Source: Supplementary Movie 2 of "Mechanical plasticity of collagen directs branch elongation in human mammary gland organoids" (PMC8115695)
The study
The authors embed single primary human basal mammary epithelial cells, from breast reduction tissue, in floating collagen type I gels, where they grow into branched organoids over about 14 days. They ask how cell contractility, cell movement and the surrounding collagen interact while branches grow (branch elongation phase about day 7 to 9).

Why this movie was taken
It is a drug test of contractility. An organoid that has already formed branches is treated at day 10 with 10 µM Y-27632, an inhibitor of Rho kinase (ROCK), which lowers actomyosin contractility. There is a single greyscale panel that looks like transmitted light, with no fluorescent marker visible; the imaging mode is not stated for this movie. The small dark dots are probably the tracer beads the authors embed in the gel to follow its deformation. No untreated control is shown. Frames are 10 min apart; the printed clock runs from 0 to 1390 min. Scale bar 150 µm.

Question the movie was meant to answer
What happens, if anything, to the shape and surface of the organoid, its branches and the nearby gel during about 23 h with the ROCK inhibitor?

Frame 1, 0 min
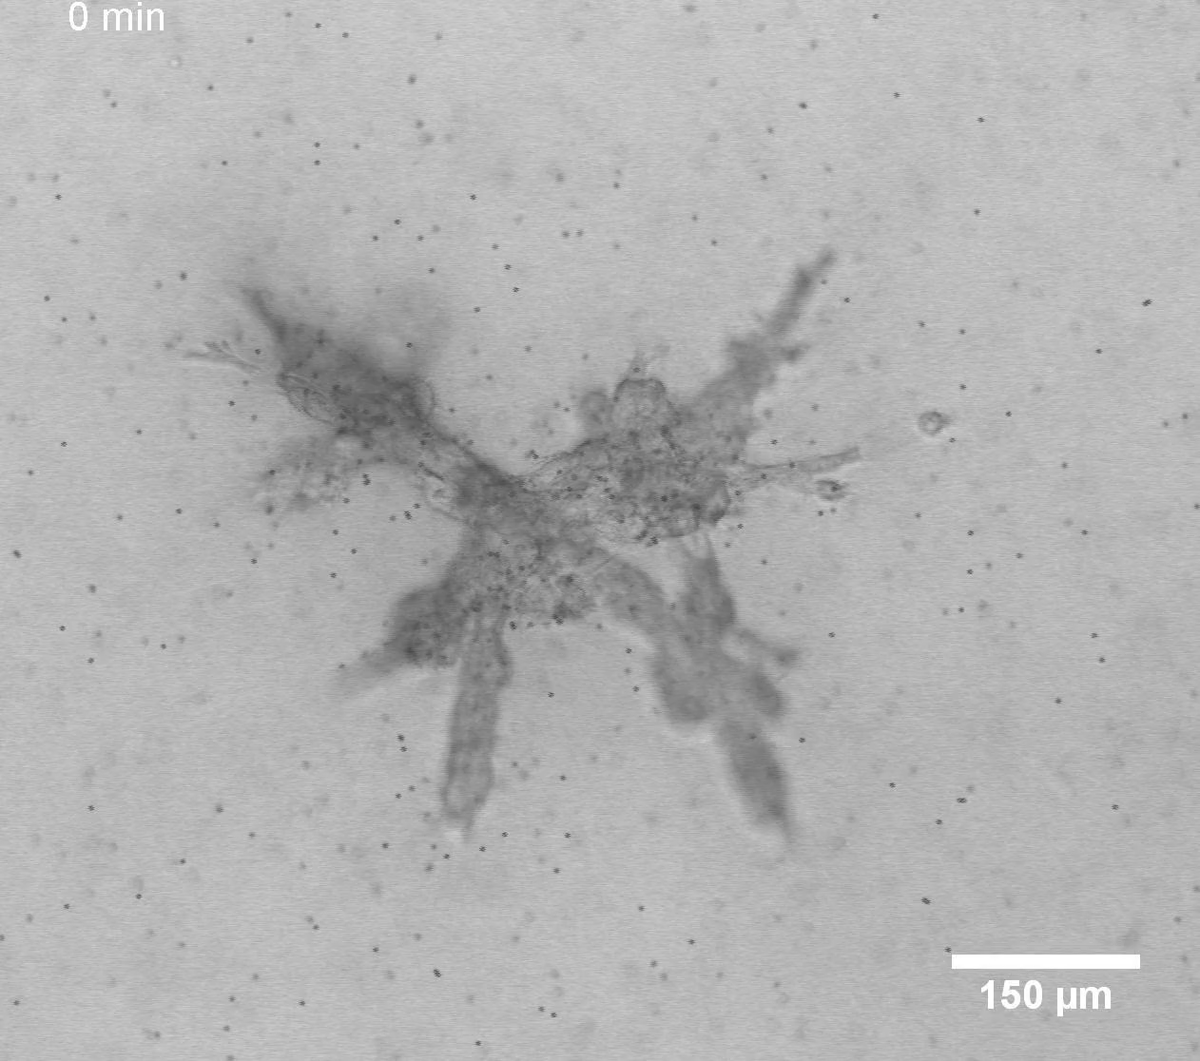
A single human basal mammary epithelial cell has divided over about ten days in floating collagen I to build this organoid, a multicellular core sending branches in several directions across roughly 500 µm. Other work shows that such branches advance as cells move along them and pull on collagen, while the gel's fibres align and stiffen in response. That pull comes from myosin II sliding actin filaments. ROCK sustains it by phosphorylating myosin light chain and by inhibiting the phosphatase that would reverse this. Y-27632 blocks ROCK, so the movie asks whether a formed branch needs continuing tension to keep its shape, its smooth surface and its hold on the gel.

At the start the organoid still has the compact form expected of contractile tissue: the branches are cohesive cords with mostly smooth edges, several tapering to a pointed tip, and individual cells are hard to tell apart. Fine processes already extend into the collagen at a few sites, notably from the two upper sides, so thin protrusions alone cannot later be credited to the drug. Dark dots, probably tracer beads, crowd over the core, perhaps because earlier contraction gathered gel there, though one frame cannot show tension. Several branches lie out of focus, which limits judgement of their surfaces.

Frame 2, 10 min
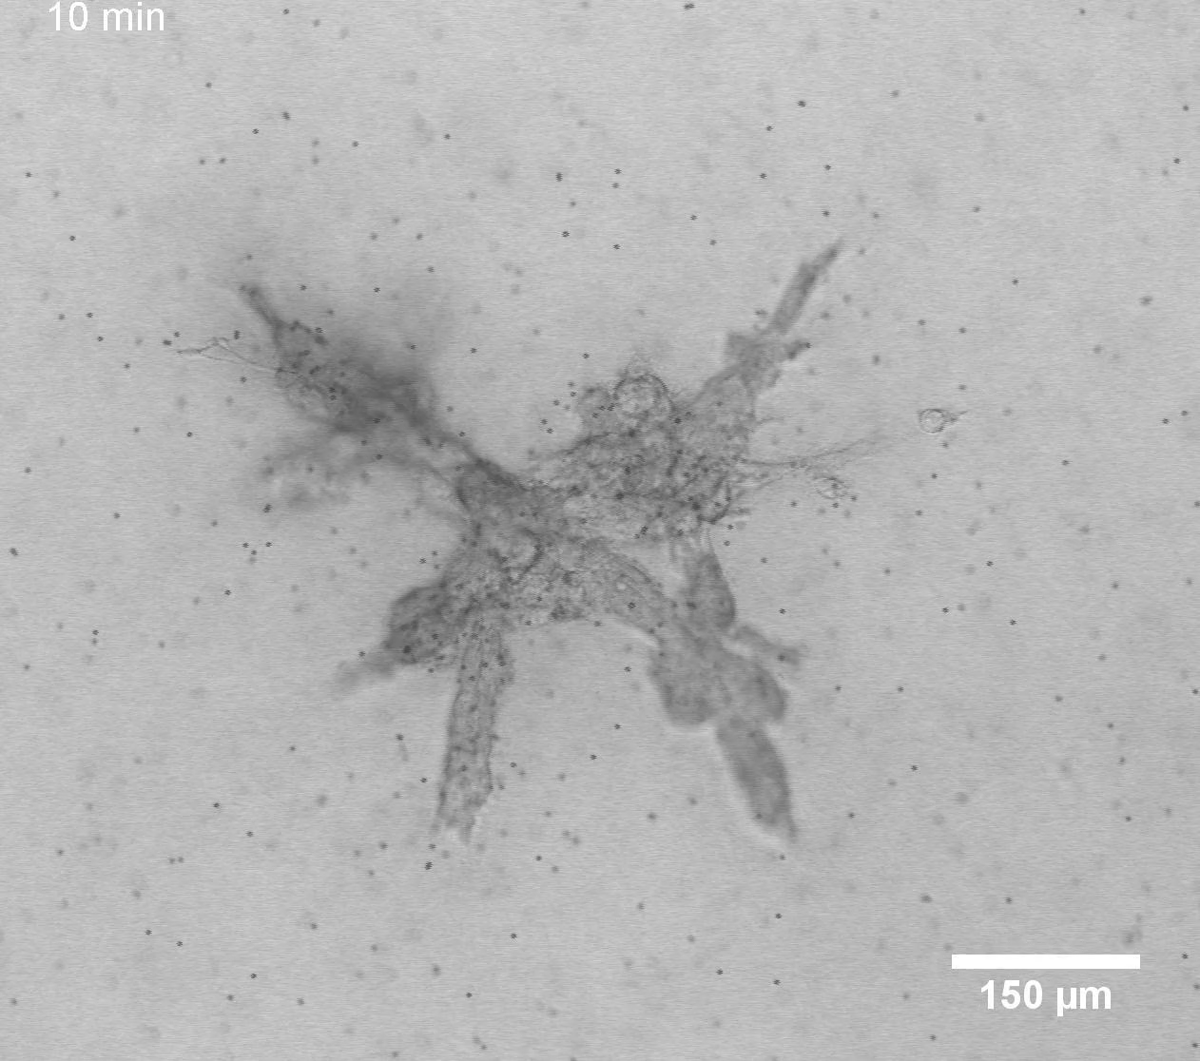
The organoid keeps its overall architecture over these ten minutes: the core and every major branch stay in place, with no obvious retraction or collapse. Its surface may already be responding. The downward branch has a rougher outline with short spikes and a ragged tip, and the process on the right of the core, a tapered cord before, now looks like a spray of fine strands. The lone cell beyond it shows a short projection.

Y-27632 can lower myosin light chain phosphorylation within minutes, and in other cells the slackened cortex lets thin, Rac- and Arp2/3-supported protrusions spread, so this timing is plausible. However, the set of sharp beads changed even far from the organoid, so the focal plane shifted, and some spikes may simply have come into focus. For the same reason, the smooth edges I described at the start may have been partly blur, and the beads cannot yet show whether the gel relaxed.

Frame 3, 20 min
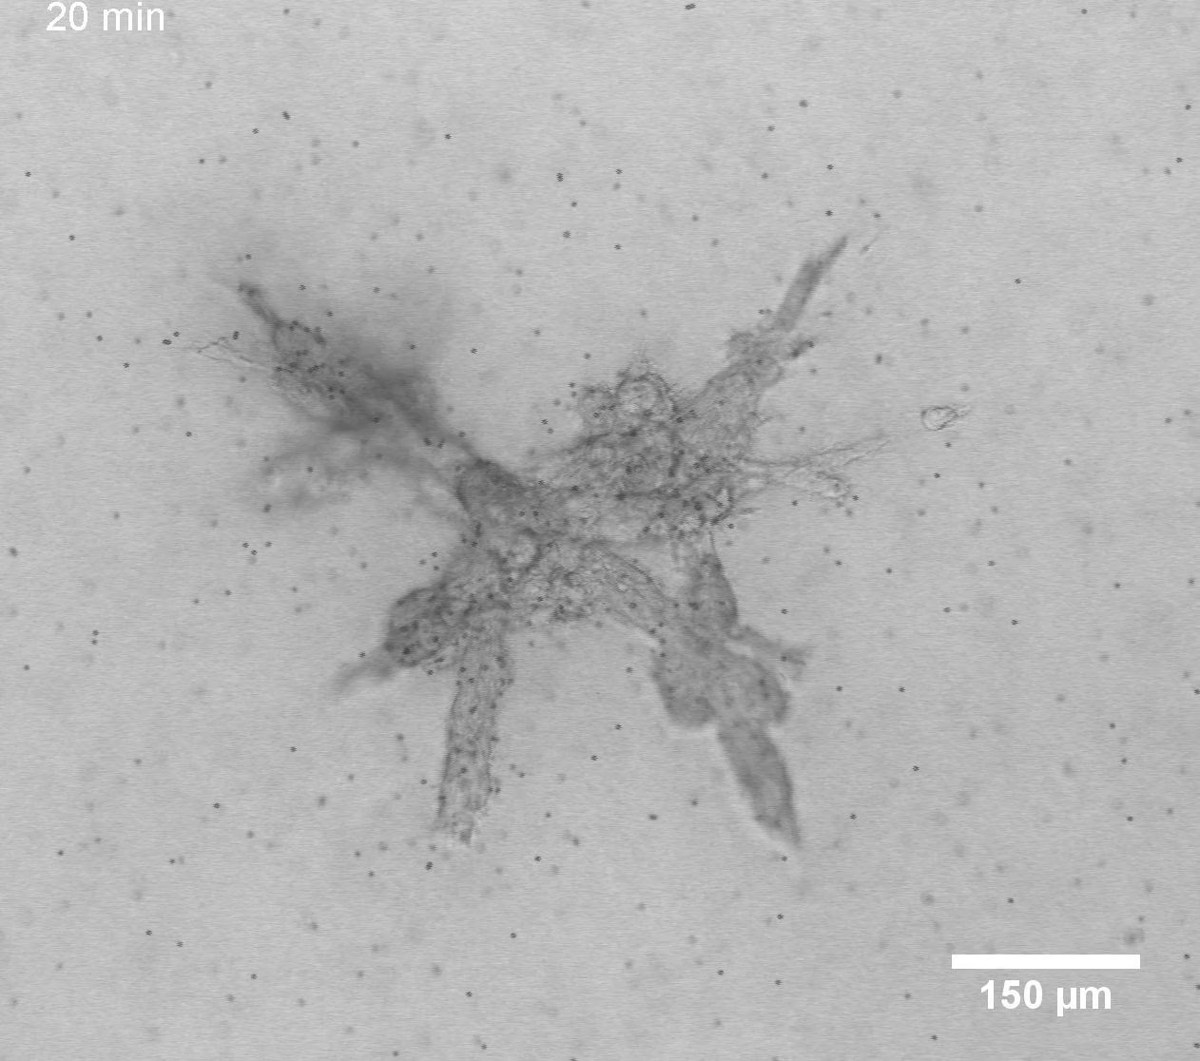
The organoid is becoming more protrusive at its edges while its framework holds. The lone cell gives the clearest sign: it was nearly round with one short projection, and is now drawn out and pointed away from the organoid. Fine strands on the right of the core remain splayed and look more distinct, the small side branch at lower right has a more frayed tip, and a faint thin process now lies just beyond the upper right branch tip. Many of the same beads are sharp in both frames, so the spikes are now harder to dismiss as a focus change.

With ROCK blocked, weaker cortical tension probably lets actin polymerization push the membrane outward. The response is uneven: the fine processes at upper left look shorter or fainter, perhaps because they left focus. Beads shift by only a micrometre or two, with no clear gel recoil, and no branch has collapsed. Without a control, ordinary protrusive activity remains possible.

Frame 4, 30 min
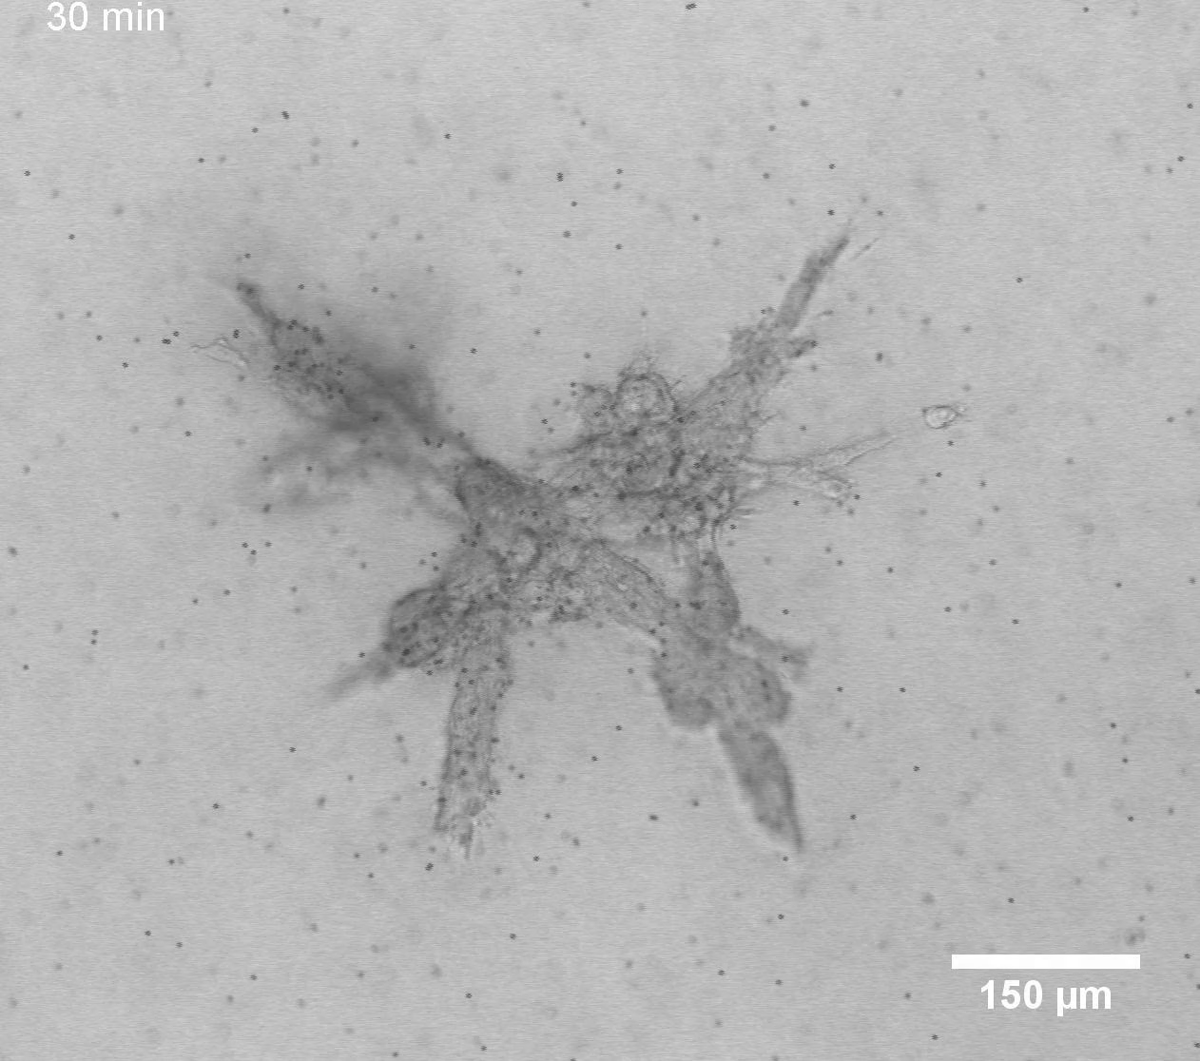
The organoid is becoming spikier over more of its surface, while its cells stay joined in the same core and branches. Short, roughly radial spikes now stand out more clearly around the rounded lobe on top of the core and along its right flank. The downward branch has longer thin processes at its tip, and a fine extension is clearer at the upper right tip. The lone cell keeps its pointed form. Spikes appearing at separate sites suggest that many surface cells are losing cortical restraint together, probably letting actin-driven protrusions extend between collagen fibres.

The gel may be starting to relax. Many beads on opposite sides of the organoid lie about a micrometre farther out, as expected if cells that had been pulling the collagen inward now pull less. This is near the limit of what can be seen, and a small focus change could contribute. The branches show no obvious shortening or widening, so any early loss of tension has not dismantled them.

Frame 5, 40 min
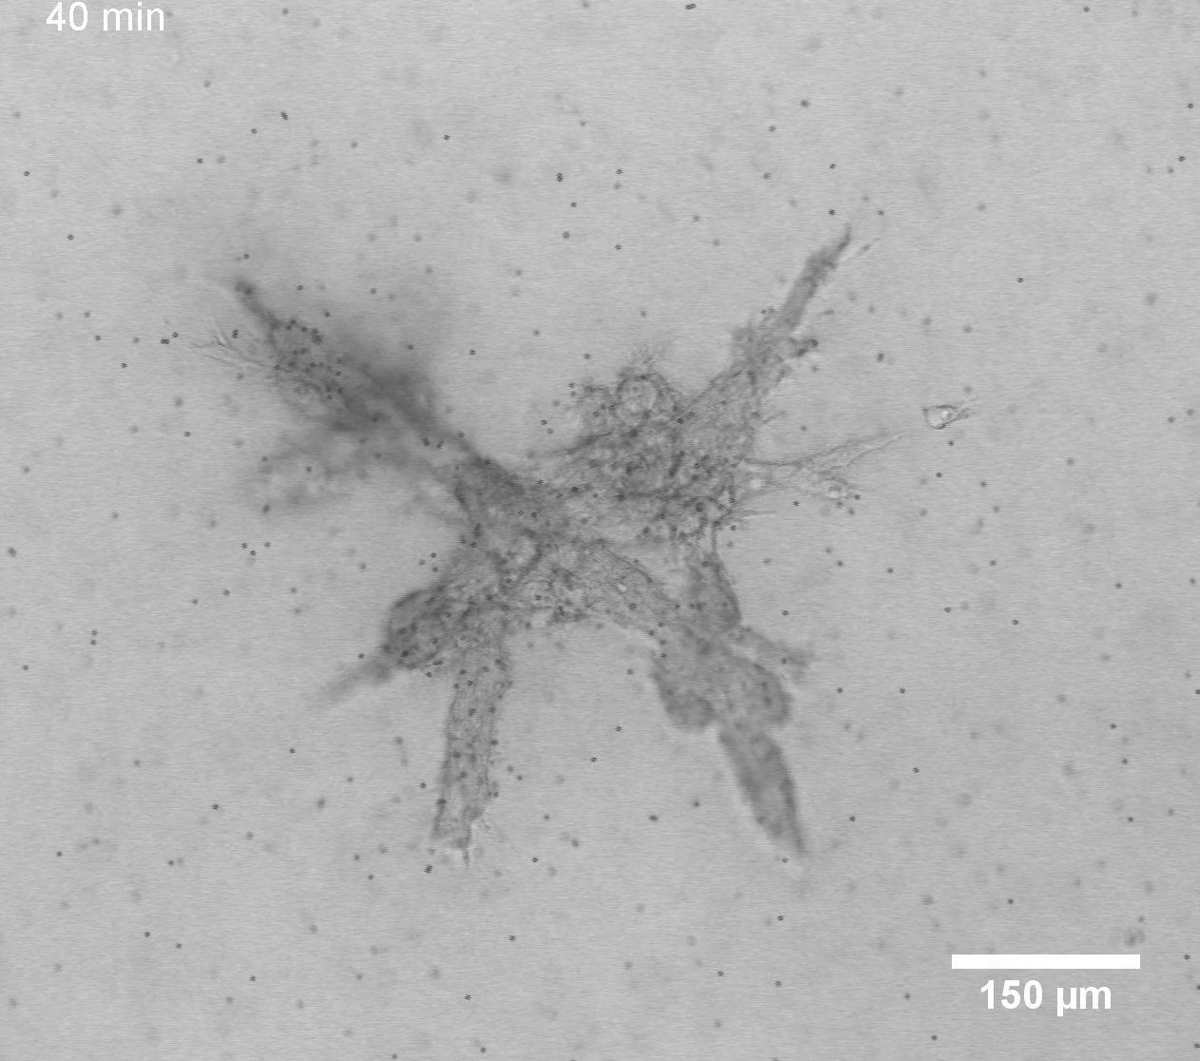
The surface cells are now extending protrusions at nearly every branch end, while the multicellular cords keep their width and connections. At upper left, fine processes fan out more widely, with a new strand angled upward, so the shortening I suggested at 20 min was temporary or a focus effect. The lone cell sends longer, diverging processes away from the organoid, showing that this response does not require neighbours. The lower left and lower right tips reach slightly farther, though both are blurred. With myosin II probably less able to restrain the cortex, actin polymerization can drive these thin extensions; they lengthen cell edges without yet showing that whole branches are growing.

The rounded lobe on the core has a less crisp, more bristly outline, perhaps because its cells are slackening or because focus changed. The gel is still loosening slightly: in these ten minutes beads barely move, but since 10 min nearly nine in ten have shifted outward, by close to 2 µm. That fits weaker pulling on the collagen. The shift is no larger beside the organoid than far away, however, so loosening or swelling of the whole gel fits as well.

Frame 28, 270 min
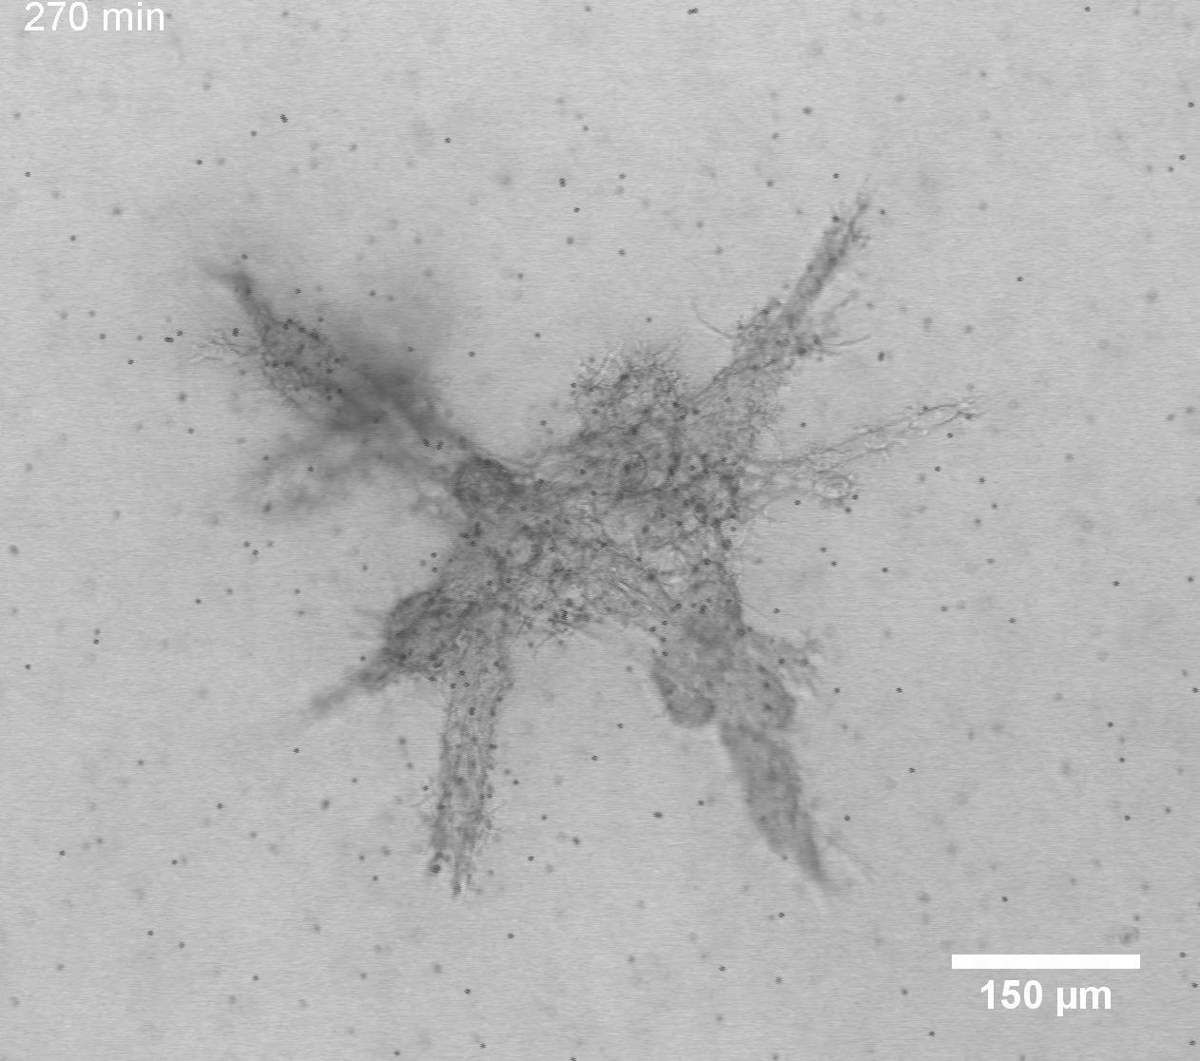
Over these four hours the organoid shifts from compact cords to an extended, bristly tissue, but it does not fall apart. Several branch tips now reach about 20 to 35 µm farther, most clearly the downward, lower right and upper right ones, so this is more than focus change. The lower right branch looks spread, and its fine strands end beyond the tip. Hair-like, sometimes curved processes cover core and branch sides. The lobe has lost its rounded cell outlines, and the gap in the core has filled with a meshwork, probably of cells spreading over one another. A strand from the core meets the lone cell at about 130 to 150 min; the cell stretches into a spindle in line with it and stays as the strand's end, so it has probably joined the organoid.

Low ROCK activity probably lets actin assembly dominate, favouring spreading over rounding. The gel first gives, then tightens: beads creep outward until roughly 100 min, about 3 µm from where they lay at 10 min, then reverse and end about 2 µm closer than at 40 min. The outward phase fits early relaxation, whether of this organoid's pull or of the whole gel; its reversal means that protrusions, residual myosin activity or other cells in the gel are pulling again.

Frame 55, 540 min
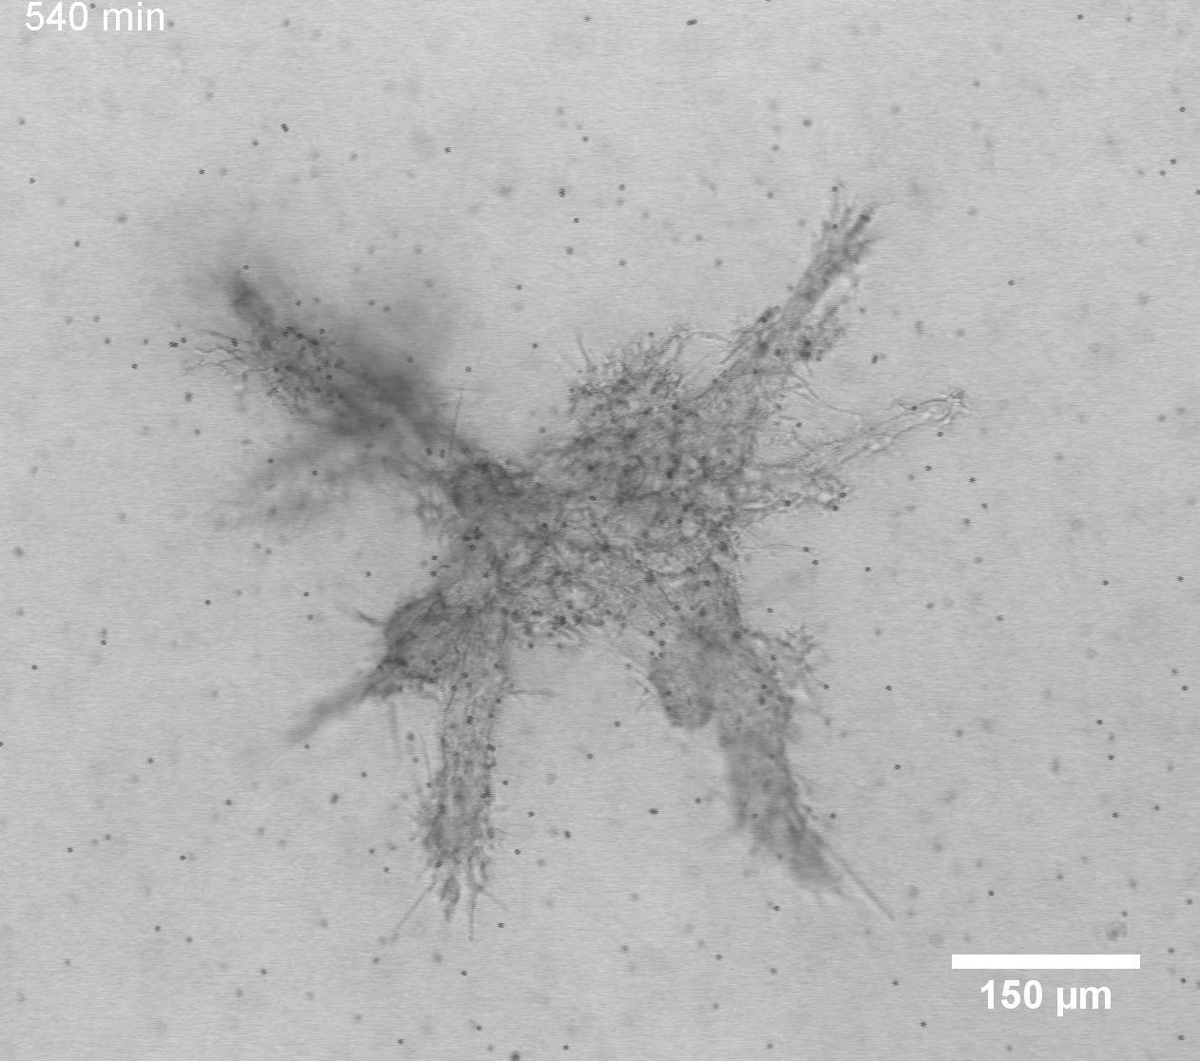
Protrusion is now turning branch ends from tapered cords into splayed fans, while whole-branch elongation slows at the upper right and lower right tips. The downward and upper right tips have split into separate pointed processes; the longest downward ones reach about 30 µm farther. The lower right branch is broader, with one straight process reaching about 50 µm past its end. Weak cortical tension probably lets leader cells spread side by side instead of being held in a tight point. In fibroblasts, low contractility gives similarly long processes, supported by microtubules. The lower left tip advances by roughly 20 to 25 µm. The right-hand strand, with the former lone cell still at its end, draws back by about 10 µm, little more than the beads beside it, so the collagen probably carries it inward. Core and branches stay connected, so the tissue is loosened but not dispersed.

The gel moves clearly inward and the early outward motion is fully reversed: beads on all sides lie about 6 to 10 µm nearer the organoid, after a steady drift of nearly 2 µm per hour. Residual myosin activity, or traction along the processes, may be pulling collagen, but beads far away move as much as near ones, so compaction of the whole floating gel also contributes or could explain it.

